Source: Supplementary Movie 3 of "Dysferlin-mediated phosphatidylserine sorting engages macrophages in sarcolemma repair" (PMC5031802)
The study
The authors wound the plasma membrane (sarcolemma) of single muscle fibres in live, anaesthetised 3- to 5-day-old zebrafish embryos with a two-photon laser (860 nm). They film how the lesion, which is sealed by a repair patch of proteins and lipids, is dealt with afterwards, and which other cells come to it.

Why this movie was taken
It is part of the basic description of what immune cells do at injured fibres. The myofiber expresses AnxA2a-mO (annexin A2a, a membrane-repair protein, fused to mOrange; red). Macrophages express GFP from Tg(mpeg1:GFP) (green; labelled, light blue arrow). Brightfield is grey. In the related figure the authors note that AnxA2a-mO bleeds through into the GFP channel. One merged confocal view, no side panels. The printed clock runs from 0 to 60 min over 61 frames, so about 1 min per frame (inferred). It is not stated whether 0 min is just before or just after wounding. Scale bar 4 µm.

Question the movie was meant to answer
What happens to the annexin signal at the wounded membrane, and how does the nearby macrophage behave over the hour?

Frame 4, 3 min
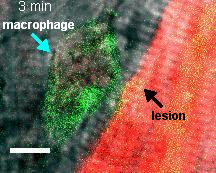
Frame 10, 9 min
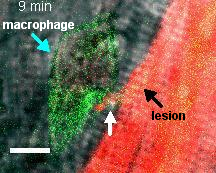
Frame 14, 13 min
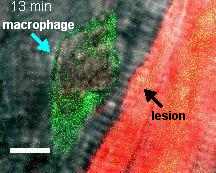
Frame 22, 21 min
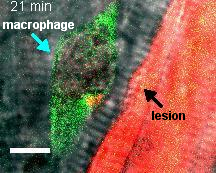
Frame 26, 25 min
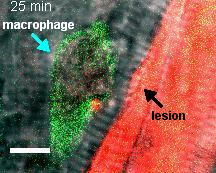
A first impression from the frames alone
The lesion signal comes back in pulses after removal, each weaker than the last. Seen: the GFP-channel signal and edge bulge at the lesion build at about 3-8 min and collapse as the first strand leaves. They rebuild at about 14-17 min and collapse as the second strand leaves at 18 min. A smaller rise at about 31-33 min fades with no delivery. A patch stripped once should not refill after a quiet, smooth-edged pause. Inference: pulling off patch may expose or reopen membrane, letting calcium back in and recruiting fresh annexin, so removal and re-patching would form a damped cycle. Alternatives are one large patch harvested in portions, or repeated macrophage reaches whose GFP makes up the pulses.

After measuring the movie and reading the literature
Wound signal returns three times beside a macrophage
In one filmed muscle fibre, green signal appeared at the wound three times in about 35 minutes and the neighbouring macrophage took material away after the first two; the signal is probably the macrophage reaching back onto a patch that is still there, but only the first of the three visits is directly supported.

One fibre, one macrophage, one movie. A zebrafish muscle fibre was wounded beside a GFP-labelled macrophage. The first reader saw lesion signal return in ever weaker pulses and proposed that each removal of patch reopens the membrane and recruits fresh annexin.

Limits first. Separate channels are printed for two times after wounding only, neither during pulses 2 or 3. Calcium was not imaged in this fish. My test for a green bridge between macrophage and lesion failed for pulse 2.

All three green pulses are real: peaks of 57, 41 and 39 over a baseline near 10, with quiet intervals and no fourth. Against flanking frames, pulses 2 and 3 are +23 and +21, while pulse-free windows reach at most 3. Two of the three end as a red strand passes to the macrophage. The rest does not hold. Pulses 2 and 3 are nearly equal, and the third is larger when scaled to the neighbouring fibre. The edge bulges by about 0.9 µm only in pulse 1, with a 2-3 pixel shift before strand 2. Red does not rise in pulses 2 and 3, but the display compresses red, so this is weak.

What is the green? The authors say annexin bleeds into this channel. Yet in Fig. 1a-c, apparently this recording, green extends from macrophage to patch at 240 s, and at 1,500 s a bright red bulge remains with no green spot. So the patch was not gone between pulses 2 and 3, and patch can be bright without green. That favours macrophage GFP over a lasting patch eaten in portions.

The support is uneven. For pulse 1 it is direct. For pulse 3, green in the gap next to the lesion exceeds every pulse-free window. For pulse 2 the gap is ordinary (12th and 19th of 41 windows), and gap green also rises in frames 26-28 with no pulse. I put macrophage GFP at 75%, 50% and 60% for pulses 1, 2 and 3. That a process lies above or below the edge is inferred.

A refill remains possible mainly for pulse 2. It does not suit pulse 3, which no removal precedes for over 10 minutes. In Supplementary Movie 1, without a labelled macrophage, annexin rises once and never refills in 20 min; no other movie repeats the situation.

The paper reports partial ingestion and plots total scanning time (Fig. 2m), but I found no pulses or repeat visits in passages read. Process extension to laser lesions is known for zebrafish microglia. What is new is small: three timed pulses and two deliveries in one cell.

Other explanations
(1) Patch refills after each removal, through renewed calcium entry (first reader): about 15% that this adds anything, chiefly in pulse 2. For: pulse 2 lies between two removals; 2-3 px outward shift before strand 2; no gap signal in pulse 2; compressed red could hide annexin. Against: pulse 3 begins over 10 min after the last removal; bright patch with no green at 1,500 s; no red or bulge rise. Calcium untested.
(2) One lasting patch eaten in portions: about 75% as the account of the annexin. For: legend 'ingests parts of repair patch', residual bulge at 1,500 s, 2 deliveries. Does not itself explain the pulses.
(3) Bleed-through from dense patch adding to pulse 1: about 40% as minor contributor; red rises there.
(4) Local focus or z shift: about 15%. For: edge shifts and slight neighbour change in pulse 2. Against: flat control boxes.
(5) Laser autofluorescence or second wounding: about 4%. Nothing in the Methods passages read.
These overlap and need not sum to 100.

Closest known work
PMC5031802 (source; opened): nearest. Same event: an adjacent macrophage ingests parts of the patch; scanning time is measured. Left as new: three timed green pulses and two deliveries in one cell.
PMC4553390 (opened, passages): zebrafish microglia extend and retract processes over minutes toward laser-ablated neurons. Differs: dying neurons, not a patch on a surviving fibre; no pulses at one spot in passages read.
PMC4073275 (opened, passages): brain phagocytes after neuron ablation; context only.
PMC8161413, PMC8850298 (abstracts in search only): trogocytosis, nibbling of live cells; no muscle patch in abstracts.
PMC7565960 (abstract only): AnxA2 at muscle injury; no macrophage in abstract.
PMC8648768 (listing only) cites Uderhardt 2019 on macrophages cloaking microlesions; not read.

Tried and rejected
Damping: not shown between pulses 2 and 3. Bulge rebuilding: first edge trace was disturbed by labels and repeated with fixed interior starts; bulge in pulse 1 only, plus a 2-3 px shift before strand 2. Red pulse: none in pulses 2 and 3, though the same measure finds pulse 1. Whole-frame gain, bleaching: rejected by control boxes; whole-frame dip in frame 31 precedes pulse 3 but does not match it. Green bridge, all windows ranked: not found for pulse 2, present next to the lesion for pulse 3; my earlier general claim that gap green rises with the pulses is withdrawn. Bleed-through calibration is rough because red is compressed.

